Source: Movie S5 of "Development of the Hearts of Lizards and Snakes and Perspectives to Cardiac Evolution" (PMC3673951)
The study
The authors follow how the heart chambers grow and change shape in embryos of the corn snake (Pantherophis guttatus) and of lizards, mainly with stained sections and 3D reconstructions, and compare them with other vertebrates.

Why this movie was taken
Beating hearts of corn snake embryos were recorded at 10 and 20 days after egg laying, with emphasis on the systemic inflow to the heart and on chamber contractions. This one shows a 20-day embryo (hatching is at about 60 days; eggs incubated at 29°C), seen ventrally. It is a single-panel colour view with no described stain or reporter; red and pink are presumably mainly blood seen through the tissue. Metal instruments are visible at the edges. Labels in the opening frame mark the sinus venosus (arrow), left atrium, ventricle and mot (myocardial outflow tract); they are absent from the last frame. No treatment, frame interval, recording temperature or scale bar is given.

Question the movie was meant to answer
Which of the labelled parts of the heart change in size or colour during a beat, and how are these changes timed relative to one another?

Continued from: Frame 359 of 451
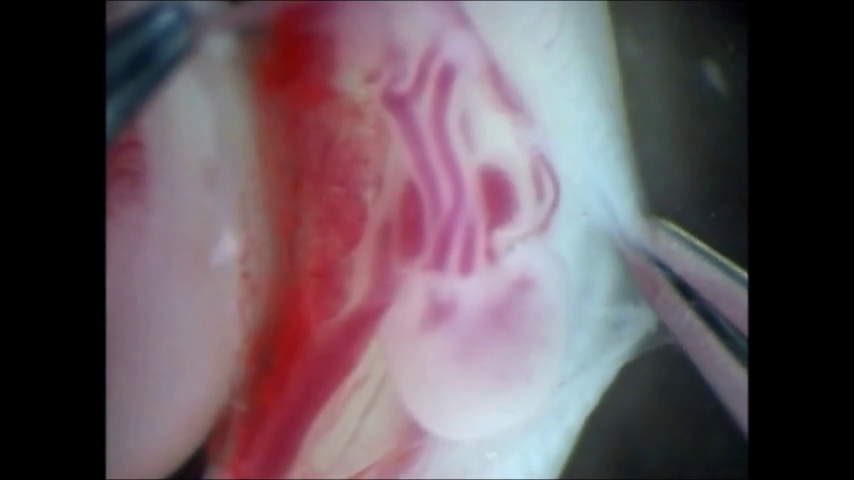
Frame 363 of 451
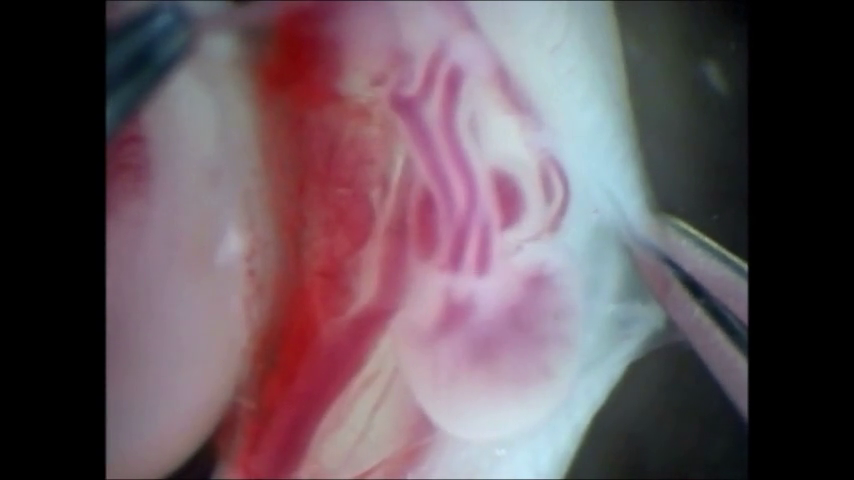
Both atria are now pushing blood into the ventricle, so the fourth sequence goes from sinus emptying to ventricular filling. The left atrium shrinks further into a compact, rounded pool, and the small spot of blood between it and the ventricular base disappears, probably because it has passed through the atrioventricular canal. The probable right atrium shortens and narrows over the same frames and is still shrinking at the end, so it contracts with, or slightly behind, the left.

The ventricle reddens within only four frames, after its body had barely changed while the sinus emptied. Its blood deepens below the left atrium, spreads through the centre, and merges with the enlarging patch at the outflow root, while the apex stays pale. Relaxing trabeculae probably reopen their spaces as atrial blood arrives; how much each contributes cannot be separated here. The sinus crescent stays thin, so its refilling has not clearly begun, and ventricular ejection has yet to start.

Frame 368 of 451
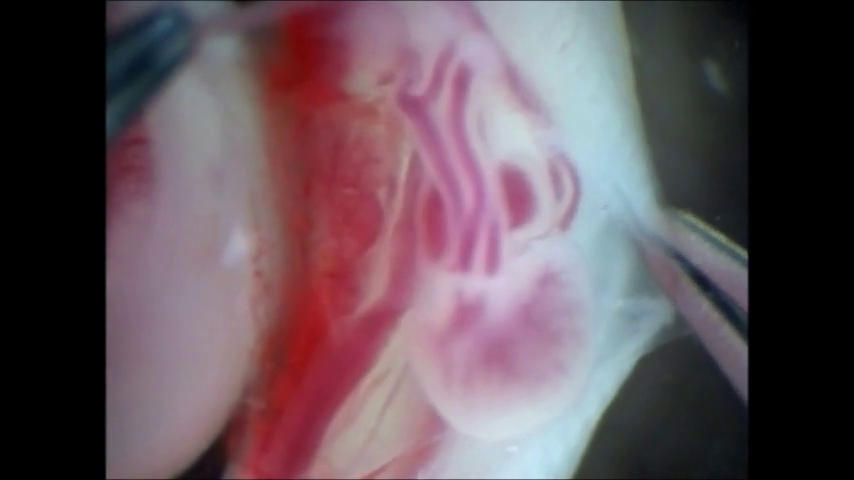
The ventricle is near the end of filling, and the left atrium has begun to relax, repeating the handover seen in the earlier beats. The ventricular blood pool deepens in the centre and toward the apical side, with short streaks at the margins where blood probably enters spaces between trabeculae. The apex itself stays pale, and the pool has not retreated, so ejection is not yet evident.

The left atrium, most compact at the start, grows into a taller, wider pool. The probable right atrium is still finishing its contraction and is near its smallest by the end, so the right side empties a few frames behind the left and probably supplies part of the late ventricular filling. Left atrial refilling again begins before visible ventricular emptying. Venous inflow is the likeliest source; a little backflow cannot be excluded, but the ventricle does not pale. The sinus crescent looks at most slightly fuller, a change hard to separate from the shift of the whole preparation. The ventricle approaches this fullness about 55 frames after it last did, so the rhythm still holds.

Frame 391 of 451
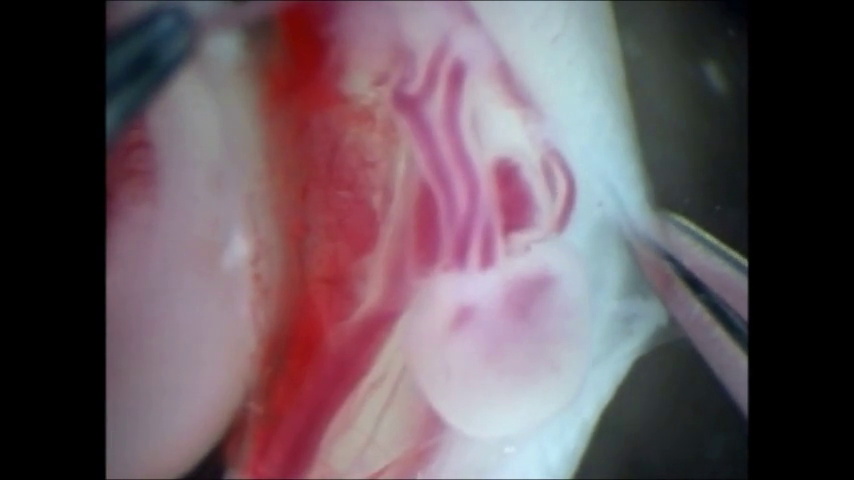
The ventricle tops up briefly and then ejects in the fifth systole seen here. Its blood pool is densest a few frames after the previous note, with streaks reaching toward the apex between the trabeculae. The margins then pale inward, a dense core persists briefly in the centre, and that core clears to leave the usual two basal remnants. The outer contour again changes little, so trabeculae probably thicken and close the spaces between them from the periphery inward.

The outflow tract repeats its own cycle. A short column of blood joins the outflow root to the arteries around peak filling, fades during ejection at the same time as the ventricle or a few frames later, and leaves a white tract and a small root patch by the end. Closure of the tract during ejection would help keep ejected blood from returning. The arteries stay filled without clear widening.

The left atrium keeps broadening and lengthening throughout, and the probable right atrium widens too, so both fill while the ventricle empties. The sinus crescent, thin at the start, becomes thicker and redder by the end, a clearer refilling than in the previous beat. Peak filling comes about 55 frames after the last, so the rhythm persists.

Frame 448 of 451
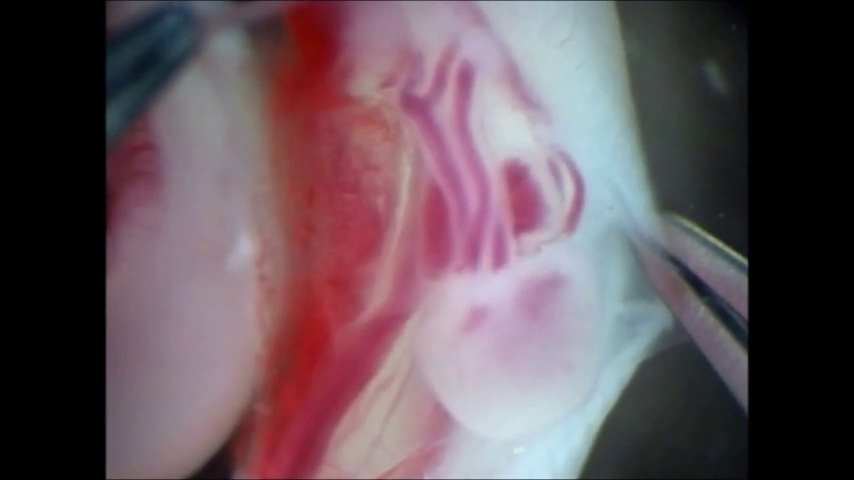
The heart completes one more full cycle, the fifth sinus-to-ventricle sequence, and ends in its sixth observed systole. The body of the ventricle first stays pale and contracted, while the patch at the outflow root grows and the outflow tract loses its whiteness. The sinus crescent then thins and fades while the left atrium is still large, and the probable right atrium swells. The left atrium next shrinks to a small pool, the probable right atrium follows, and the ventricle reddens from its base. Blood reaches furthest toward the apex, in streaks between trabeculae, once the left atrium is already re-expanding. A column of blood then joins the outflow root to the arteries; the ventricle pales from its margins, its central core clears last, and the column vanishes, leaving a white tract and the two basal remnants.

The sinus crescent is clearly redder by peak ventricular filling, so its refilling begins before ejection. By the end, both it and the left atrium are full again.

Five repeats, spaced roughly 55 frames apart, make active sinus contraction ahead of the atria the best-supported reading, with the swelling right atrium as its likely target. The outflow tract empties last, with or just behind the ventricle. Contraction of its own muscle probably contributes, but passive emptying cannot be excluded. The arteries never clearly widen.

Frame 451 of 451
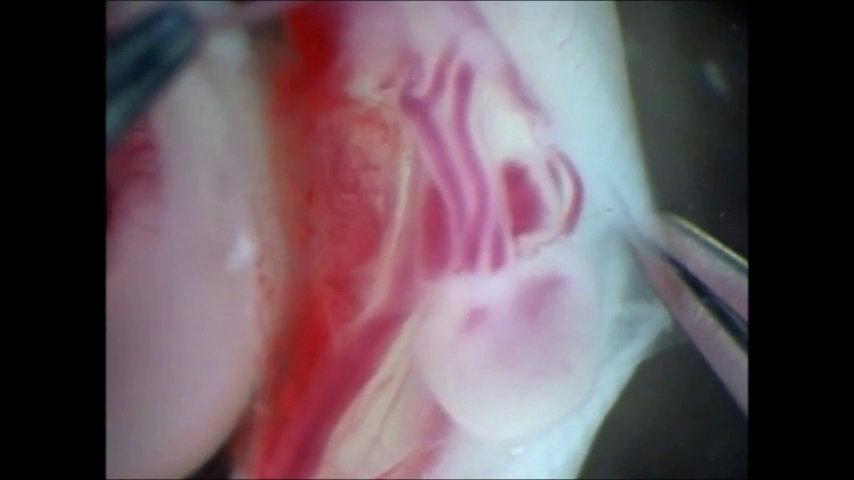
The heart does not visibly change over these last few, nearly identical frames. The ventricle stays late in systole, with its pale apex and two basal blood remnants, while the left atrium and sinus crescent remain full and the arteries keep their width. The outflow tract is still white, at or just past its emptiest, and its root patch has not yet begun the growth seen in earlier pauses. The trabeculae probably stay shortened while venous blood waits upstream. The next sinus contraction has not begun when the recording stops.

The movie therefore shows sinus venosus, left atrium, ventricle and outflow tract emptying in that order, beat after beat, with ventricle and outflow tract overlapping closely. That order fits activation starting near the sinus, as mapped in adult anoles and pythons (PMC5532247), but electrical activity was not recorded here. Whether the outflow tract whitens by its own contraction or simply drains behind the ventricle remains open.

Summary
This 20-day corn snake heart pumps blood through chambers that contract in series. The labelled opening, through frame 151, is one held image. After it, six ventricular systoles and five sinus-to-ventricle sequences are visible, repeating about every 56 frames. No frame interval is given, so heart rate is unknown; every sixth frame nearly repeats the one before, as in 25-to-30 frames per second conversion, which would suggest roughly 30 beats per minute if playback is real time.

In each sequence the sinus venosus narrows and pales first, while the left atrium is full and the body of the ventricle pale. The probable right atrium swells as this happens, clearly in three of five beats. About 10 frames later the left atrium shrinks, the right atrium follows, and the ventricle reddens from base toward apex. As the left atrium re-expands, the ventricle reaches peak filling and a faint column of blood crosses the myocardial outflow tract. The ventricle then pales from apex and margins inward, the tract whitens, and two basal remnants are left (frames 278, 391, 448). Trabeculae probably drive emptying by closing the spaces between them, since the outer contour shrinks little.

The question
The movie largely answers this. The sinus venosus and left atrium change in size and blood content. The ventricle changes strongly in blood content but barely in outline. The outflow tract changes more faintly, but regularly. They empty in the order sinus, left atrium, ventricle, outflow tract. Half-emptying falls near frames 238, 247, 268 and 270 in one beat and 406, 415, 437 and 437 in the last, so the tract empties with the ventricle or up to about 3 frames later. The tract is whitest about 17 frames after peak ventricular filling, then regains blood while the ventricular body is still pale. Five repeats and the swelling right atrium favour active sinus contraction, as does the sinus-to-atrium delay mapped in pythons (PMC5532247). Without pressure or electrical recordings, passive emptying of the sinus or outflow tract is not fully excluded. The great arteries show no clear widening.

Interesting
First, the body of the ventricle hardly fills until the atria empty (frames 242–253, 359–363), yet it is less than half refilled when the left atrium is smallest. Later right atrial emptying, ventricular relaxation and spreading of blood probably supply the rest. Confidence is moderate. Blocking atrial contraction or pacing the ventricle alone, while measuring ventricular volume and pressure, would test this.

Second, the outflow tract and the patch at its root refill during the ventricular pause, before the sinus and atria contract (frames 223–236, 278–291). The tract may relax early and take in a little arterial or residual ventricular blood; its closure in systole may also act as a valve. Confidence is high for the timing, low for the source. Doppler or tracked blood cells across the tract would test this.

Third, two basal remnants persist through every systole and merge during filling. They may be partly separated regions of one lumen: the one at the outflow root perhaps the cavum pulmonale, which lies to the right and ventrally in squamates (PMC4156344), and the other perhaps the cavum arteriosum. Confidence is high for the remnants, low for their identity. Dye injected into each atrium, followed by sections of the same heart, would test this.

Fourth, the left atrium regains about 35–50% of its lost area by peak ventricular filling, and the sinus also starts refilling before ejection. Because the ventricle is still reddening, venous return is likelier than backflow. Confidence is moderate. Doppler at the atrioventricular canal would test this.

